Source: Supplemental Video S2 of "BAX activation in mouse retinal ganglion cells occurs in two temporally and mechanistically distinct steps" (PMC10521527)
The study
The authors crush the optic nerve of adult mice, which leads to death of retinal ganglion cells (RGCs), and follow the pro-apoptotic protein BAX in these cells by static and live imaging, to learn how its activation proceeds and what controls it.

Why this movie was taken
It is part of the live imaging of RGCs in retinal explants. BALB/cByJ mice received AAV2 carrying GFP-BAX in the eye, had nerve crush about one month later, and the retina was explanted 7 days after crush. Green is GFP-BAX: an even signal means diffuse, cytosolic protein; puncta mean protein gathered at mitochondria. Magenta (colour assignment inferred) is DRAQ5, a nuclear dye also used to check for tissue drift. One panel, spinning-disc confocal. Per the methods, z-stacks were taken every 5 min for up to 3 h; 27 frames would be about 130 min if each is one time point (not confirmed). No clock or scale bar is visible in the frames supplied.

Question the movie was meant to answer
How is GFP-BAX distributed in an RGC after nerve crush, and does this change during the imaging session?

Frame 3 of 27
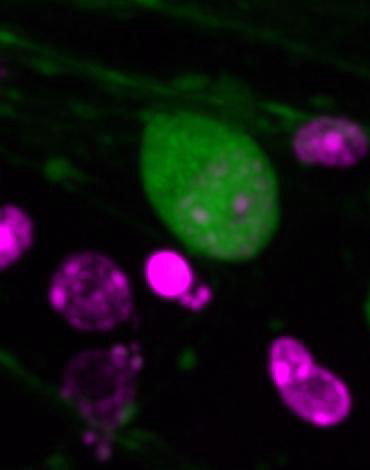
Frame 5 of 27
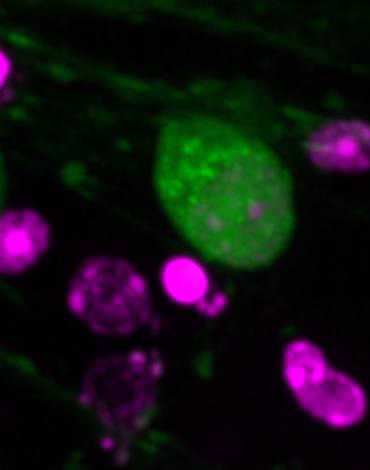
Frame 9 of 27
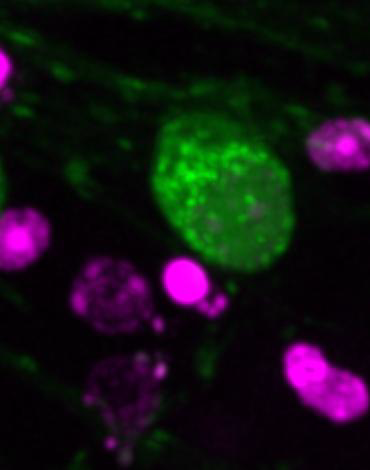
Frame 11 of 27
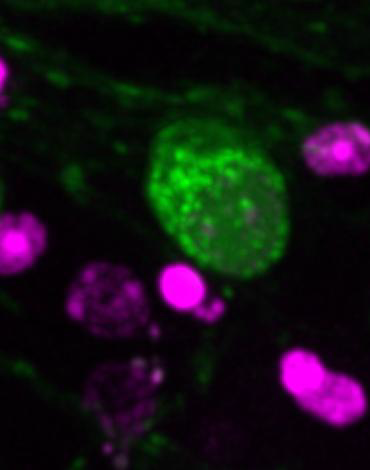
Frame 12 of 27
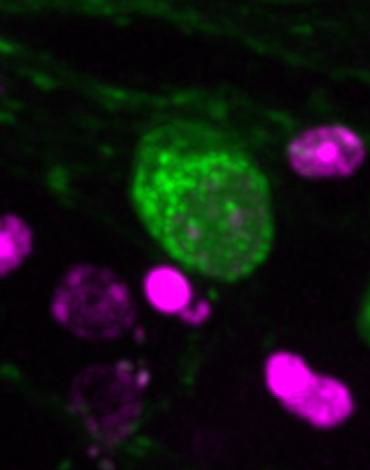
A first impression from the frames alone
One RGC gathers GFP-BAX into soma-wide puncta, then returns it to a diffuse state without collapsing. In the frames, GFP-BAX goes from even (1-2) to mottled (3), punctate (4-13) and nearly smooth (24-27). Diffuse signal falls as puncta form and rises as they fade, so bleaching or degradation alone fits poorly. Soma and chromatin do not condense. BAX puncta are usually read as a step toward membrane permeabilisation, and reversal of visible gathering has been described in other cell types. That this is reversible mitochondrial recruitment in an injured adult neuron is inference: no mitochondrial or permeabilisation marker is shown, and focus drifts.

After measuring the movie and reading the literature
Death protein clumps, then disperses in injured neuron
In one injured retinal nerve cell, the cell-death protein BAX gathers into spots over about 50 minutes and then spreads out evenly again within about the next hour without the cell collapsing; this is real, but it is exactly what the authors made the movie to show.

What cannot be tested comes first: this movie has no mitochondrial or permeabilisation marker, no z-stack and no follow-up, so the cell's fate and the cause of the reversal are open.

What is seen, in 1 of 1 GFP-BAX neuron measured, is a full cycle. An adult retinal ganglion cell, a week after its axon was crushed, draws GFP-BAX into puncta and lets it go again. Puncta contrast climbs from 0.047 to 0.126 at frame 12 and is 0.040 at frame 27; the images agree. All 41 tracked loci lose at least half of their rise, 33 at least 80%. At 5 min per frame, consistent with the published stills, the peak is near 55 min.

The protein is redistributed. Diffuse nuclear signal falls from 105 to 81 and recovers to 116. Loci fade largely in place: the puncta map still correlates 0.77 with the peak at frame 18 and 0.37 at frame 27. The soma does not shrink.

Depth change is the serious rival. Nuclear DRAQ5 dips during the cycle and correlates with puncta contrast at -0.79, and two-dimensional total GFP varies by up to 39%. Yet frames 3, 15 and 22, matched for DRAQ5, have contrast 0.050, 0.110 and 0.050, so depth does not make the cycle.

Video S1, the stable example, shows full reversal in 0 of 2 cells. One stays at its maximum; the other loses about 12% of its rise in four frames, against about 35% here over the same interval. S1 ends too early to exclude a later fall.

Recruitment to mitochondria, reversed before commitment, is the best reading for this cell (about 90%). The paper states that such puncta were earlier localised to mitochondria and shows punctate neurons that are 6A7-negative or retain cytochrome c. BCL-XL or adhesion as cause is the authors' model, untested.

It is not new. The file is titled as translocation followed by retrotranslocation, Fig. 4A is this cell, and Fig. 4B-D and S3 plot the kinetics. The paper counts 5 of 33 cells, though its abstract says about 6%. The nearest independent paper opened, PMC3594749, shows the same reversal in epithelial cells that reattach. What is left is a footnote: the nuclear pool drains and refills too. Verdict: real, correctly read, and the stated point of the movie.

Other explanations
1) Focus or depth shift as main cause (about 5%). For: DRAQ5 and puncta contrast correlate at r = -0.79; 2D total GFP changes by 39%; DRAQ5 alone can linearly follow the early rise. Against: matched-DRAQ5 frames 3, 15, 22 differ twofold (0.050, 0.110, 0.050), peak contrast (frame 12) is later than the DRAQ5 minimum (frame 9), and many puncta fade in place. Decisive test, full stacks, not available. 2) Non-mitochondrial GFP-BAX clusters that dissolve (about 3%). For: no marker in this movie. Against: the paper's statement that these puncta localise to mitochondria. 3) Bleaching or degradation (<1%): diffuse signal rises as puncta fade. 4) Early death with mitochondrial breakdown (about 1-2%): no shrinkage or condensation by frame 27, but no later frames.

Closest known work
PMC10521527 (opened, source): identical cell and claim; nothing central is left as new. PMC10246290 (opened, preprint of it): same claim, 5/33 cells. PMC3594749 (opened): nearest independent paper; GFP-Bax gathers on mitochondria of mammary epithelial cells on detachment and reverses on reattachment before MOMP, through FAK/Akt. Same: reversible gathering before MOMP. Differs: cultured cells and induced reversal, not spontaneous reversal in an explanted adult neuron. PMC5020405, PMC5864878, PMC5509671 (not opened, search openings only): Bax retrotranslocation through VDAC2/Bcl-xL. PMC5589231 (not opened): BAX recruitment kinetics by live imaging.

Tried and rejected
Depth shift as sole cause: not excluded by correlation (r = -0.79) but rejected by matched frames. Bleaching and saturation. Repeated frames: none found (S1 likewise). Contradiction of the published OFF rate: dropped; OFF is slower than ON here too (p < 1e-5 over non-independent loci), whole-cell contrast slopes were about equal (0.0025 v -0.0028 per min), and my sigmoid fits were too noisy to use. My first S1 mask merged two cells from frame 10; replaced by per-cell ROIs, which exposed the 12% slip in one cell.

